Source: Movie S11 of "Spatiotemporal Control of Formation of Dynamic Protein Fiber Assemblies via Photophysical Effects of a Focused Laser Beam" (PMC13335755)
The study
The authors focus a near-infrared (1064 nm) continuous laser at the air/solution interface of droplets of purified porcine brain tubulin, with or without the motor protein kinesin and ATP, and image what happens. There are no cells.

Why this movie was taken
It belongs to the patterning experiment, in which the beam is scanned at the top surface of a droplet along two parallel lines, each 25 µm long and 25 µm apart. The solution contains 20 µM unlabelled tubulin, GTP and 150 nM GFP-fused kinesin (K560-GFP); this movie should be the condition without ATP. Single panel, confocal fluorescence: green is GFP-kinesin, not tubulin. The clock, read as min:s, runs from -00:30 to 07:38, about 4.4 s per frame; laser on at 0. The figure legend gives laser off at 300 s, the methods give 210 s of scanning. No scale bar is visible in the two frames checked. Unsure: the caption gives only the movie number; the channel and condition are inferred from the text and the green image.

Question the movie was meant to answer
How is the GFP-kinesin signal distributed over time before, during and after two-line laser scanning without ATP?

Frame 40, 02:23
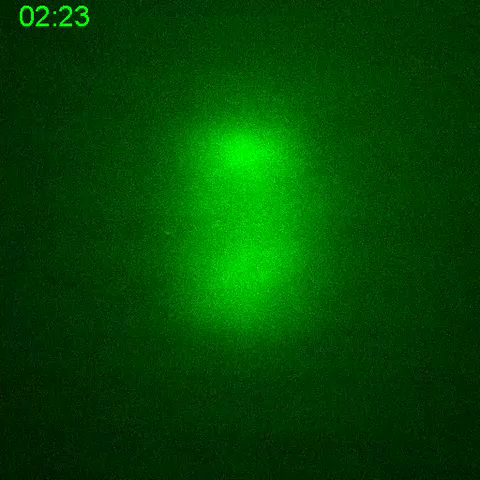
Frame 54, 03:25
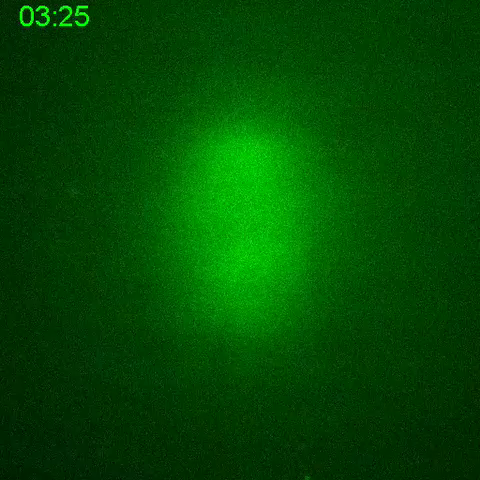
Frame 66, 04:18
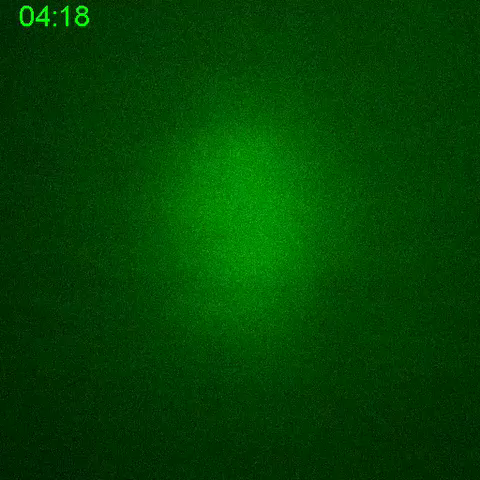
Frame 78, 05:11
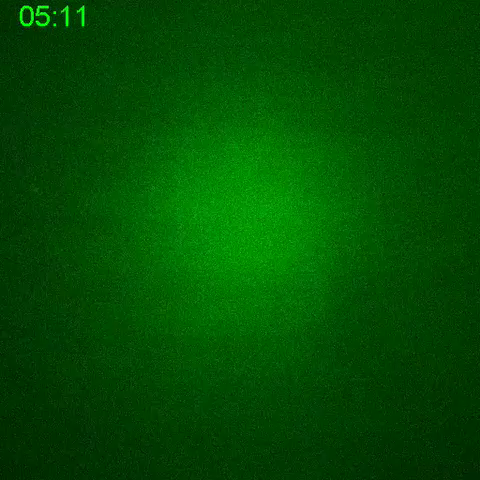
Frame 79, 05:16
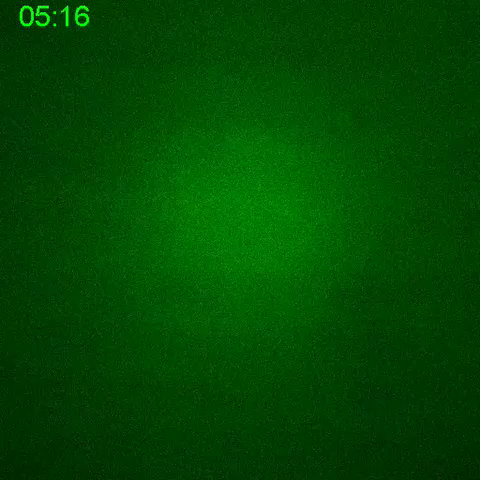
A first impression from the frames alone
GFP-kinesin ends up with a single maximum between the beams, and the cloud lasts until the laser goes off. Seen: by 03:25 the two line maxima have flattened into one oval. By 04:18-04:49 the brightest region lies in the gap, not on either scanned line. It keeps or slightly regains brightness until about 05:00, then disperses. Inference: a trap that simply follows the beam should leave two maxima. A central maximum that needs the laser suggests collective confinement. Heat-driven surface flows from the two lines might converge there, laser light might be redirected by dense protein, or the interface might deform into a shallow lens. Optical trapping at solution surfaces is known in other systems to build assemblies extending beyond the focus. The alternative is optical: the dark body described in the companion transmitted-light recording may hide the line signal and leave the gap as a false maximum.

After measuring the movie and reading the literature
Motor cloud fuses between two laser lines
In one recording without ATP, fluorescent kinesin gathered by two scanned laser lines fused into a single cloud, slightly brighter in the unscanned gap because the lines faded faster than the gap, and it dispersed after the laser stopped.

Untested first: nothing in these files measures trapping light, flow or depth, and the no-ATP two-line condition was filmed once. The cause of retention in the gap therefore stays open.

Seen: GFP-kinesin collects on both lines, the peaks move inward and fuse. In 12 of 12 frames from 64 to 75 of this one recording the gap is brighter than both lines, by 16±2 grey levels over the top and 34±2 over the bottom. It is a plateau about 10% above the brighter line. The gap did not gain motor late: its signal peaked near frame 46 and fell, while the lines fell faster. Nearly half the summed signal was lost before laser-off. The first reader's observation holds; 'collective confinement' is too strong.

The main worry was masking by the dark body. It clears in one frame at laser-off. Top-line transmission then rises 3.6-fold but GFP only 11%; the gap rises at least as much, and no two peaks return. The bottom line rises most, 29%, so partial masking there is likely. Masking of both lines is unlikely, within the 4.4 s resolution. Blur explains part: blurred frames that approach the observed ratio come out about 10% or more too long.

Gap darkening accompanies fusion, covers the same oval and depends on the laser, whereas fibres remain. The simplest reading is one mobile, protein-rich cloud joining two accumulations. Against a tight link, darkness is deepest near the top line rather than in the gap and does not track GFP inside the oval. The brief rise after laser-off is partly general (far field +6%, and +4% with ATP), but the gap did not rise with ATP.

With ATP, 0 of 12 matching frames show a gap maximum. That sample brightened 20 frames later and was still rising when stopped. At equal line brightness the two movies differ much less than at the end; at equal delay they still differ. An ATP effect is possible but unproven from one movie each.

Fig. 5a prints the fused cloud; the text describes only fibre growth and collision. The nearest opened papers show laser-held gold particles outside a focus and flat dye signal in a dark apoferritin condensate. What remains new is modest: fusion of two scanned protein accumulations with faster loss at the lines. Replicates, line-spacing series, z-stacks and 1064 nm scatter imaging would decide the cause.

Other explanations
1. Dark body masks the lines: about 0.08. Test: unmasking at laser-off. Transmission at the top line rises 3.6-fold (0.25 to 0.91) but GFP 11% (78.9 to 87.7); gap GFP rises 16% then 24% (95.2 to 110.8, 118.0); no two peaks return. Against me: the bottom line rises 29% (62.7 to 81.0), the largest step in frame 76, so some masking there is likely, though it stays below the gap. Positive control S13: top line still above gap one frame after off (139 vs 104), but its bottom line (89) was already lost. Material can move within 4.4 s.
2. Blur or passive spreading only: about 0.17. Blurring frame 46 by 24-32 px gives gap/top 1.07-1.13 at length 224-230 px; observed 1.20 (same box method) at 207 px. From frames 22-40, ratios near 1.1 or above need 239-288 px; none of the tested blurs reaches 1.20. Fringe fibres stay sharp. This fails as the whole story, but the late-frame mismatch in length is modest (about 10%).
3. Bleaching, denaturation or exclusion of GFP at the lines: about 0.15. For: lines fade faster. Against: S13 lines keep brightening. Not excluded.
4. Redirected 1064 nm light, or thermal flow: possible sub-mechanisms, untested. Remaining probability (about 0.05) is other causes.
HEAT-DIMMING: far field steps up 6% in S11 and 4% in S13 at laser-off, but the S13 gap falls (113 to 111 to 54). Stated power is 300 mW; the paper's 20 K/W would give about 6 K (inference), so cooling explains only part of the S11 rise.
ATP AS CAUSE: confounded. S13 reached the same level 20 frames later (onset frame 30 vs 10). At equal top-line level 120-210 the gap/top ratio was 0.45-0.52 in S11 and 0.31-0.43 in S13, so much of the late difference had not yet appeared. At equal delay (45 frames) S11 was at 0.96 and S13 still about 0.43, so delay alone does not explain it. But S13 was still brightening when stopped and fusion in S11 came after its peak; later fusion is not excluded.

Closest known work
Nearest opened: PMC9464242 (passages). Gold particles trapped at a glass/solution interface scatter the beam and hold others outside one focus, in swarms of about 20 x 8 µm; it also states that dielectric objects can be held outside by light propagation. Same: interface, 1064 nm, laser-held matter outside the beam. Differs: metal particles, one focus.
PMC12569677 (passages). Apoferritin condensate: flat dye signal while transmission is lowest at the centre, possibly quenching. Same: dark, laser-held protein body with flat dye signal. Differs: about 1.2 µm, one focus.
PMC13335755 (source, opened): displays the fusion in Fig. 5a.
Abstracts only, not opened: PMC7615027 (hydro-thermophoretic trap outside a beam), PMC10014072, PMC12136475 (motor-microtubule networks).
Left as new: fusion of two scanned-line accumulations, with faster line loss leaving a gap maximum, in protein. Ten title/abstract searches found no such report; absence is weak evidence.

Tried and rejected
Fixed two-Gaussian line model: poor even at frame 40 (rms 18.8), not used as evidence. Blur fit from frame 22: matches the envelope, leaves the gap about 17 grey levels short. In-oval pixel correlation: near zero late. S7 tracking: clipped. S2 centre/peak 0.92-0.98: flat disc, no clear hollowing, so it does not support general signal loss at the beam. Diffusion constant: not reported, loss is three-dimensional. Cooling as the full cause of the post-laser rise: not supported by the S13 gap. 'ATP prevents fusion': not kept, confounded by growth stage. Not possible here: replicate, z-stack, 1064 nm scatter, tracers, spacing series.

